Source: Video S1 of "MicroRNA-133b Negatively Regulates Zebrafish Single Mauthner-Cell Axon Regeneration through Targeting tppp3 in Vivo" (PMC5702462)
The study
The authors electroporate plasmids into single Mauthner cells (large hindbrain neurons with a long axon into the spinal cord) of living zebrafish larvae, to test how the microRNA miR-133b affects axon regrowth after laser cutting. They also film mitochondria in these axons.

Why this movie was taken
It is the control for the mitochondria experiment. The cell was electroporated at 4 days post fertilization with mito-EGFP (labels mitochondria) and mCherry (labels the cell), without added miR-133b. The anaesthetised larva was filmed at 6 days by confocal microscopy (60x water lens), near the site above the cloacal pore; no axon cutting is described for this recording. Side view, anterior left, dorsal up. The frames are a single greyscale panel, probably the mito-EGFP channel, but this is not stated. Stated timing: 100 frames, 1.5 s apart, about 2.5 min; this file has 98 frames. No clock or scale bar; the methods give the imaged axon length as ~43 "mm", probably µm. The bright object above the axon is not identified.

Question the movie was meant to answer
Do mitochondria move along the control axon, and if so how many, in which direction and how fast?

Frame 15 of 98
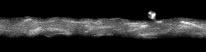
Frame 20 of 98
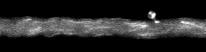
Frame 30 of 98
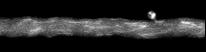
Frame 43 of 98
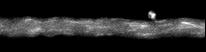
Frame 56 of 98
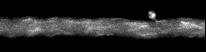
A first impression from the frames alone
A mitochondrion at a probable collateral base changes form repeatedly and swings from pointing tailward to pointing headward. The resident begins as a thin tailward streak and becomes a compact bright spot by frames 17-20. It is stretched tailward again by about frames 30-34, compacts again at 72-73, and by 78-81 is an oblique streak running headward into the axon. It keeps that orientation to the end. One end stays close to the foot of the thread, so it behaves like an organelle hinged at a branch point. Several changes coincide with passing mitochondria, but one headward passer (frames 59-62) had no effect. Inference: passers tug or push it, or it is held at the branch by one end while opposing motors, or microtubules that turn into the collateral, act on the free end. Tilting in depth, or replacement of the resident by another organelle, could look similar.

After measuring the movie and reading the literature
A parked mitochondrion shortens, restretches, then slides past its branch
In one living fish axon, a single mitochondrion parked at the foot of a side stalk shrinks to about half its apparent length, stretches out again about 18 seconds later, and finally slips about one body length towards the head; two of these three changes coincide with another mitochondrion passing in the same direction, but three of five passers had no immediate effect.

This rests on one organelle in one movie, with three changes and five passers. Tests of depth tilt, identity and cause could not be run.

A short mitochondrion lies on the dorsal edge of an uncut Mauthner axon, beside the foot of a stalk. The first reader reported compaction, stretching, a second compaction and a hinged swing. The first two are in the pixels. Over frames 14-18 the far end draws in, the near end shifts slightly headward and the streak becomes a bright spot about 0.8 µm long instead of 1.9 µm (pixel size inferred). At frames 27-30 it lengthens again. Drift and repeated frames do not explain this. Among 23 bright positions it shows the largest step in position, spread and peak, though by a small margin for the last two.

The last event is not a second compaction. At frames 69-74 both ends move headward together at about 0.2 µm/s, length stays near eight to nine pixels, and light lost on the tailward side appears on the headward side. The simplest account is a slide of about one body length round a bend. Brightness does rise again by frame 76, as a passer arrives.

Whether the first shortening is real is open. Light is only loosely conserved. Vertical width is unchanged in one comparison and larger in another, so tilting in depth remains a serious rival, about 35%.

Two of the three changes fall within 1.5 frames of a passer going the same way. Against a causal link, three of five passers had no immediate effect, the third change lags its passer, p runs from 0.013 to 0.46 with the choice of test, and a neighbouring streak on the same edge stays put. A push or drag is therefore a possibility, about one in five, not a result.

Video S2 shows no such event (0 of 1) but has little traffic. The source paper scores motility and speed only; Figure 6, the one figure of this experiment, does not point to it, nor do Figures 1 and 7. The nearest opened paper, PMC6579510, reports that stationary mitochondria slow passers in zebrafish axons; PMC4705540 reports exchange between residents and passers in flies. What remains new is a single example of a resident at a stalk foot shortening, restretching and sliding. I rate it a new case of a known kind.

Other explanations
(a) Passers trigger the changes: about 25%, can coexist with the best reading. For: 2 of 3 changes fall within 1.5 frames of a passer of matching direction; the third follows a headward passer by several frames. Against: 3 of 5 passers had no immediate effect; only three changes; post-hoc p 0.013-0.22 direction-matched, up to 0.46 without direction; the neighbouring streak at x = 183, with movers on the same edge, did not shift.
(b) Tilt in depth explains the compaction: about 35%, not excluded. For: conserved light with a shorter projection. Vertical width: whole-streak comparison 1.83 and 1.91 px elongated against 1.93 compact, no widening, as tilt predicts; in the same two columns 1.65 against 2.07 px, widening, as true shortening predicts. All near the resolution limit. My earlier use of widening as evidence against tilt is withdrawn.
(c) Replacement by another organelle at f69-76: about 12%. For: a tailward mover arrives at f75-76. Against: the headward tip grows outward from the foot, against that mover; the hand-over is mostly complete first; a tail-side pulse follows at f76-79.
(d) True hinge swing: about 8%. A rigid swing through depth is not strictly excluded; no folded bright spot at f70-73.
(e) Drift or stabilisation artefact: under 3%.
(f) Lasting fusion with a passer: about 5%; extra light is transient, but brief exchange cannot be tested.

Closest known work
PMC6579510 (opened, passages), nearest: zebrafish sensory axons in vivo. Passing mitochondria pause more near stationary ones. The authors raise, and judge unlikely for their slow state, one end stopping while the other moves, with compression or expansion. Same: encounters, end-wise deformation considered. Differs: the passer, not the resident, is measured; no branch foot.
PMC4705540 (opened, passages): fly axons; stationary mitochondria fuse and divide with moving ones, with size changes; bleached residents recover when passers go by. Same: residents changed at passages. Differs: content exchange, no shorten/restretch cycle described in the passages read.
PMC5258718 (opened, keyword passages): same group's Mauthner mitochondrial transport; those passages give motility and speed only.
PMC13131845 and PMC13131547 (abstract listings only): model of mitochondrial collisions and jams. The two ids in my first draft were wrong.
PMC8319186, PMC10011603 (listings only): opposing motors on mitochondria.
Left as new: one filmed example of a resident at a stalk foot shortening, restretching and sliding, with two changes timed to passers.

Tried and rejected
Fixed-box light: contaminated by passers, replaced by a path-following band. Second compaction: rejected. Hinge: not supported. Vertical width as a test of tilt: undecided. Automated passer search: several low or inconsistent hits (for example f80-85), so only tracks also visible in the high-passed kymograph were counted; that choice was made by eye. Control on 23 positions: resident ranks first but by a small margin for peak and spread. Entry into the stalk: no clear signal.

